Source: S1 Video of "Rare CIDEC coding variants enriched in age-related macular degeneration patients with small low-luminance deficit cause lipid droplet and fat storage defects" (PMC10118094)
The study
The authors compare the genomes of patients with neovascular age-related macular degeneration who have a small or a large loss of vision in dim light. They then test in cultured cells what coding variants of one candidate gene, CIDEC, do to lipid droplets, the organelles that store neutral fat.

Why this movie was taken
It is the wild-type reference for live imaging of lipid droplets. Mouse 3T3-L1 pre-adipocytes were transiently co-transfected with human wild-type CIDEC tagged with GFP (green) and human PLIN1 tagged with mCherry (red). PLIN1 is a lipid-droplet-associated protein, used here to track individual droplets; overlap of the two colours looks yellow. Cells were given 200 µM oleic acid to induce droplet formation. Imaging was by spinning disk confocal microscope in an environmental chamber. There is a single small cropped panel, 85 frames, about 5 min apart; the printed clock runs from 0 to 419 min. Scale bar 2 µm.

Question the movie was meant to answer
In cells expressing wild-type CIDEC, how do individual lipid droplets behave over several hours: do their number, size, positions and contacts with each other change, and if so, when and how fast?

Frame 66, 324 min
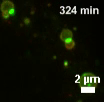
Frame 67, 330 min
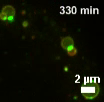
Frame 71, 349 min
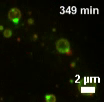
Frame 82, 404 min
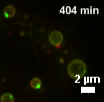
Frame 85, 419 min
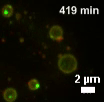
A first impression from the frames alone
The donor ends as a PLIN1-rich, CIDEC-poor remnant that stays attached for at least 70 min after transfer stops. Frames: by 344-349 min the donor is reduced to a small body with PLIN1 but little CIDEC. It moves and turns with the recipient to 419 min, even after junctional CIDEC has faded at about 374 min. Established: in CIDEC-type transfer the small droplet is expected to shrink away, and PLIN1 is a strongly bound coat protein. Inference: fat left faster than monolayer and PLIN1 could, so surplus membrane and protein collapsed into a remnant. Something other than a CIDEC plaque must then hold it on, such as a continuous monolayer neck, ER, or PLIN1-PLIN1 contacts. The background does not predict such a by-product, and PLIN1 overexpression may be needed to make it.

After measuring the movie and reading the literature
Emptied fat droplet leaves a perilipin-rich stub
In two of two fat-droplet mergers that could be followed, the emptied droplet did not vanish but left a small body rich in its coat protein perilipin-1 and poor in CIDEC. In the one followed longest, it stayed on the surviving droplet for at least 70 minutes.

Not testable here, and therefore stated first: there is no lipid dye, membrane marker, FRAP or low-PLIN1 control. What the stub contains and what holds it are unknown.

Two equal droplets dock through a bright CIDEC plaque and, after a lag, one empties into the other. The donor shrinks while the recipient grows from about 4.95 to 6.1 pixels, near the 6.24 expected from complete transfer, with summed volume roughly constant. Net transfer has essentially ended by 344 min.

The donor can then be followed without a break into a small red body on the recipient, present in 15 of 15 later frames, to 419 min. Its red-to-green ratio rises from 0.89 to a median of 2.84 while the recipient rim stays near 0.78; the shift starts while the donor is still a ring. Across 18 ways of measuring, the donor ends with 23-54% of its in-plane PLIN1 but 5-23% of its CIDEC. So PLIN1 is kept better than CIDEC, although about half or more of it also disappears, and the colour difference narrows in the last frames. The body moves a median 1.8 pixels per step relative to the recipient, against at least 4.3 for free puncta. A drift correction was too noisy to add to this. Whether it turns with the droplet or slides cannot be told.

Channel offset is excluded by the late frames, where the plaque is gone and ring offsets are below a pixel. Residual fat in a tiny droplet, GFP quenching late on, and overexpression remain open.

The paper's S1 Fig holds a second event. An unequal pair docks, the donor reddens as the plaque brightens, and a ragged red body is left beyond the plaque; Fig 4A reproduces three of those panels. The remnant is therefore seen in 2 of 2 completed wild-type transfers, one measured and one judged by eye. Only the movie shows it outlasting the plaque, 1 of 1. The text found speaks of complete fusion and does not mention it.

The supported reading is that fat and CIDEC leave the donor faster than PLIN1 does. Surplus membrane is inference. A non-CIDEC tether is not shown, since a faint yellow seam persists, and CIDEC and PLIN1 bind each other in the paper's own co-precipitation.

The kind of finding is known: Murphy et al. saw persistent perilipin structures at drug-induced fusion sites and proposed excess-membrane flaps. What is left as new is the remnant of a shrinking donor in CIDEC-type transfer and its loss of CIDEC relative to PLIN1.

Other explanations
1. Independent PLIN1-rich body arriving (about 2%). For: red puncta are in the field. Against: unbroken tracking, gradual red shift, and a second event with the same sequence.
2. Stalled transfer leaving a small droplet with residual fat (about 20%). For: fitted radius 2.4 px (0.34 µm) is near the blur limit; the recipient stops at 6.1, not 6.24 px. Against: plaque disperses, no ring seen. Differs only in core content; needs a lipid dye.
3. Crosstalk, channel offset or compression (about 2%). For: red is distorted by blocks under the saturated plaque, frames 62-72. Against: equally clear in 74-85 without a plaque; ring offsets under 1 px against about 8 px to the remnant.
4. PLIN1 overexpression or mCherry aggregation, or acidic quenching of GFP after lysosomal capture (about 15% as contributor). For: both proteins transfected, red background rises late. Against: green loss starts while the donor is a ring and the plaque is brightening. Not excluded late.
5. Focus change: could explain part of the PLIN1 fall, not the ratio against the recipient rim.
6. Shared drift rather than attachment: the field-shift estimate was too noisy to subtract (recipient step 4.4 px before, 4.7 after), so raw step correlations (0.87, 0.84) are not used as proof; the free-puncta comparison is.

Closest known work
Nearest: PMC3009727 (Murphy 2010, passages opened). Same: after fusion, perilipin A-YFP forms discrete, intense structures often fixed at the fusion site, lasting over 30 min; volume but not surface area is conserved; flaps of excess membrane proposed. Differs: rapid drug-induced coalescence, no CIDEC label. LEFT AS NEW: a remnant derived from a tracked, shrinking donor in CIDEC-type transfer, and its loss of CIDEC relative to PLIN1.
PMC9989828 (passages opened): same slow Cidec-EGFP transfer; its analysis ends when donor volume vanishes; no remnant in the passages read.
PMC4755750 (passages opened): CIDEA donors 'completely absorbed', imaged with neutral-lipid dye, which could miss a coat remnant.
PMC11413419 (passages opened): PLIN1 binds droplets fully covered by phospholipid; no remnant found.
PMC5678101 (passages opened): PLIN1 domains follow the droplet curvature, not a protruding stub.
PMC3237475: listed only, not opened.

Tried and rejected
- Ring fits failed at frames 73 and 82; re-centred.
- Red under the saturated plaque was not trusted, and totals were repeated with and without it.
- A field-drift correction was too noisy to use, and the correlations after subtraction are inflated by subtracting the same vector twice.
- My earlier statement that PLIN1 stays level and 40% is kept was one aperture; the range is now given.
- The upper-left pair never completes and is no replicate. Small puncta merging near frames 65-66 were too small to judge.
- Y61H in Fig 4A has a small red donor beyond a CIDEC spot, but no completion was followed, so it is not counted.

